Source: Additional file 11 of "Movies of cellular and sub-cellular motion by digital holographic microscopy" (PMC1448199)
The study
The authors record off-axis holograms of living microbes and cells with a pulsed 532 nm laser and a CCD camera, then compute amplitude and phase images from each hologram, with the focus set numerically, to test the method for live microscopy.

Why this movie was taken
It is one of five versions of the same time lapse of living, unstained mouse embryo fibroblasts (3T3): hologram, amplitude, phase, unwrapped phase and 3D optical profile. This is the phase version. No marker is used; pixel value reports optical phase, which depends on optical thickness (refractive index and physical thickness). It is listed separately from the unwrapped version, so it is presumably wrapped: sharp jumps in value can then be 2π wraps, not real edges. Single view, 170 × 170 µm (464 × 464 pixels, about 0.37 µm per pixel if the field fills the frame). Four selected frames; the time between them is not stated. The first and last frames supplied look almost entirely black, perhaps a decoding fault.

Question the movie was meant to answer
Can holographic phase images follow living fibroblasts over time, and do the cells change position or shape?

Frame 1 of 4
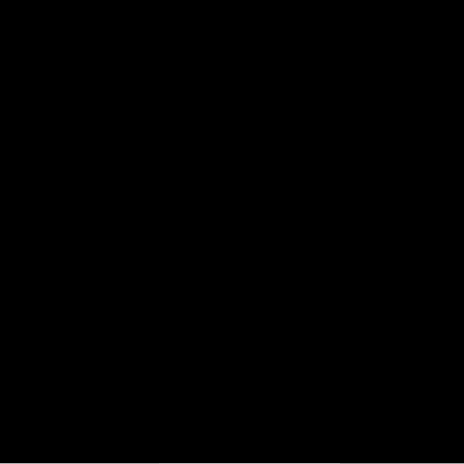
Living 3T3 fibroblasts, a mouse embryo line, are the subject here. In culture such cells grip the substrate through integrin-based focal adhesions and spread around a thicker nuclear region. They normally crawl by pushing out a protrusion with branched actin, anchoring it, and pulling up the rear with actomyosin contraction; other mouse embryo fibroblasts average about 0.4 to 0.5 µm per minute (PMC7407199). Before dividing they usually round up, which makes them taller.

No stain is needed, because protein-rich cytoplasm and organelles slow light more than the medium does. Optical phase therefore reports thickness and refractive index together (PMC3894694), and a rounded cell should delay light more than a flat one. Where the delay passes a full wavelength, a wrapped map jumps, so nested contours over a thick cell body would not be membranes.

The fibroblasts' starting state cannot be read from this frame, which is empty apart from one line along the edge of the field, in three flat blocks of slightly different level. That is a decoding fault, not a cell edge or a phase wrap. The cells themselves were there: the companion 3D optical-thickness version of the same time lapse presumably shows this moment, with about a dozen attached, slender cells joined by thin processes. One of them, a spindle roughly 80 µm long with a second elongated cell joined to its flank, gives a baseline for later movement, although this movie does not.

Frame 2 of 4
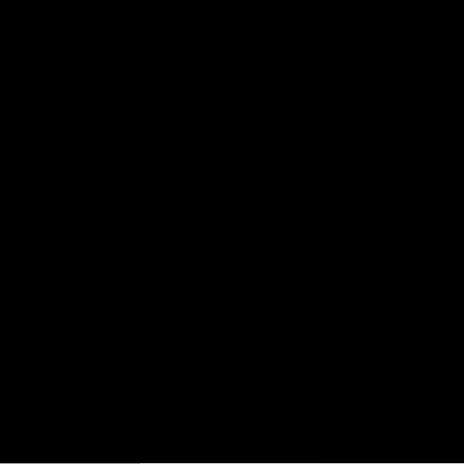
The fibroblasts still cannot be followed in this movie, since no cell body, process or rounded mitotic cell is visible. Only the edge line changes: two blocks brighten, the third dims and the steps between them shift by about 20 image points. Neither change is a cell thickening or moving. The blocks fit a few neighbouring phase values that were misread as lengths and levels of flat runs, so the whole line carries only some six image points, about 2 µm of one margin of the field, far too little to hold a cell.

What the cells did over this step comes from the companion optical-thickness version, assuming its frames match these. There the spindle cell crawls about 7 µm along its long axis relative to most other cells. Its front and rear move nearly equally and its trailing process shortens, as expected when protrusion and rear retraction are coupled, probably by actin growth in front and actomyosin behind. Most of its neighbours hold position within 1 to 2 µm, so this is one cell moving and not a shift of the field.

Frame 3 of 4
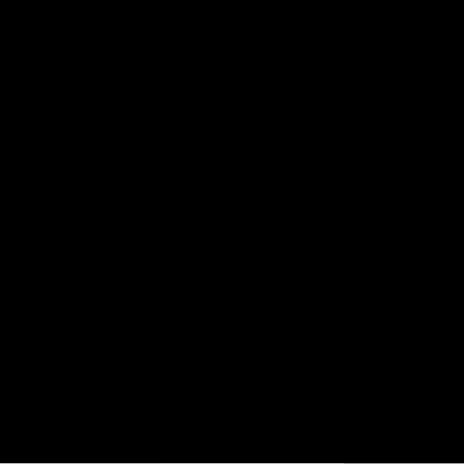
The fibroblasts remain unreadable here: this frame again shows no cell body, process or rounded cell. The edge line dims in one end block and brightens in the opposite one. A thinning or retreating cell margin should lower the phase along an irregular, graded border, whereas these blocks are perfectly flat with abrupt ends, so the dimming is not a cell flattening or leaving.

The missing cells are no sign of detachment or death either, because the companion optical-thickness version still shows them attached and branched at what is presumably this time. The spindle cell moves on in the same direction by about 4 µm, less than in the step before, and its trailing process shortens further. Several cell bodies there also read optically thicker, the spindle by roughly 0.07 µm. The cell-free background is uneven and its level drifts up in the same step, so this could be a change in the reference phase and should not be read as rounding.

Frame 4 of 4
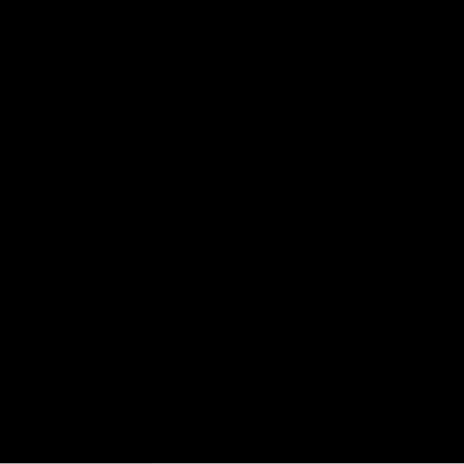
The fibroblasts give no readable sign of crawling, spreading or rounding in this last frame either, as no cell body or process appears. The end block of the edge line that had dimmed brightens again and its step almost disappears. With only a few image points from one margin behind the line, this says nothing about cell thickness in the rest of the field.

In the companion optical-thickness version the spindle cell has nearly paused at the presumably matching time: it shifts only about 1.5 µm relative to its neighbours, close to the error of the comparison, while the others keep their places and contacts. Fibroblasts elsewhere crawl discontinuously, with transient protrusions and abrupt tail retractions (PMC10881163), so a slowing would not be surprising, but unequal intervals between frames could give the same picture.

Taken alone, the four frames leave the movie's question open: they show neither that the cells moved nor that they stayed still. They also do not count against holographic phase imaging, because the fault lies in how the file was decoded and the same time lapse is readable in another version.

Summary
3T3 fibroblasts typically hold the substrate through integrin adhesions, extend actin-driven protrusions and pull in the rear with actomyosin contraction. Protein-rich cytoplasm delays light more than medium does, so a working phase map should show thin processes grading into thicker nuclear regions, and rounding before division should raise the delay. This is known from other work; none of it can be seen in this movie.

From frame 1 to frame 4, no cell body, process, nucleus or rounded cell can be recognised. Each frame is empty apart from one line along the edge of the field, made of three flat blocks whose levels and lengths change. The hologram, amplitude and unwrapped versions fail in the same way. In the hologram version the block lengths and levels, taken alternately, make a regular fringe pattern, so the blocks are neighbouring image values misread as runs. Here that leaves about six image points, roughly 2 µm of one margin.

The companion 3D optical-thickness version is readable. If its four frames match these, about a dozen slender, attached cells are present throughout. One spindle cell crawls about 13 µm along its axis, in steps of roughly 7, 4 and 1.5 µm, with its trailing process shortening, while most others stay within 1 to 2 µm. No cell there rounds up. Distances assume that version shows the same 170 µm field. The frame interval is not stated, so no speed can be given.

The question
This movie, as supplied, does not answer the question. None of frames 1 to 4 resolves a fibroblast, so no outline or thickness can be compared, and the line's changes cannot be assigned to cells. Nor do the frames show that holographic phase imaging fails, because the fault lies in decoding the file.

The companion 3D version does answer it in part: individual fibroblasts can be followed over four frames, and one of them clearly changes position while its neighbours do not. Changes in thickness are less secure. Several cell bodies read thicker in its last two frames, but the cell-free background is tilted and also rises. One cell at the field margin reads very thin inside a sharp border in its first frame and thick afterwards, which fits an unwrapping or colour-scale error better than a real swelling. A readable phase copy with known intervals would show whether the wrapped maps alone allow the same tracking.

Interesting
The line's changing level might have been a ruffling margin seen in a surviving row. The run pattern argues strongly against this (high confidence), since the line holds only a few misread image points.

The companion version offers a better lead: the spindle cell advances while most of its neighbours stay put. Its front and rear move by nearly the same amount, so it keeps its length, which suggests that rear retraction keeps pace with protrusion. No broad lamellipodium can be made out at its tip, only a narrow process. Mouse fibroblasts lacking the WAVE complex can crawl with a single thin pseudopod (PMC7407199), but a lamellipodium too thin for this display is equally possible here. Imaging the tip at higher magnification, or with an actin marker, would tell these apart.

The elongated cell joined to the spindle's flank also shifts by about 2 µm in the first step, partly in the same direction. It may be towed through the contact (low confidence), or it may be crawling by itself. Cutting the contact while tracking both would test this. Separating thickness from refractive index would also need a second measurement, such as imaging in two media of different index.

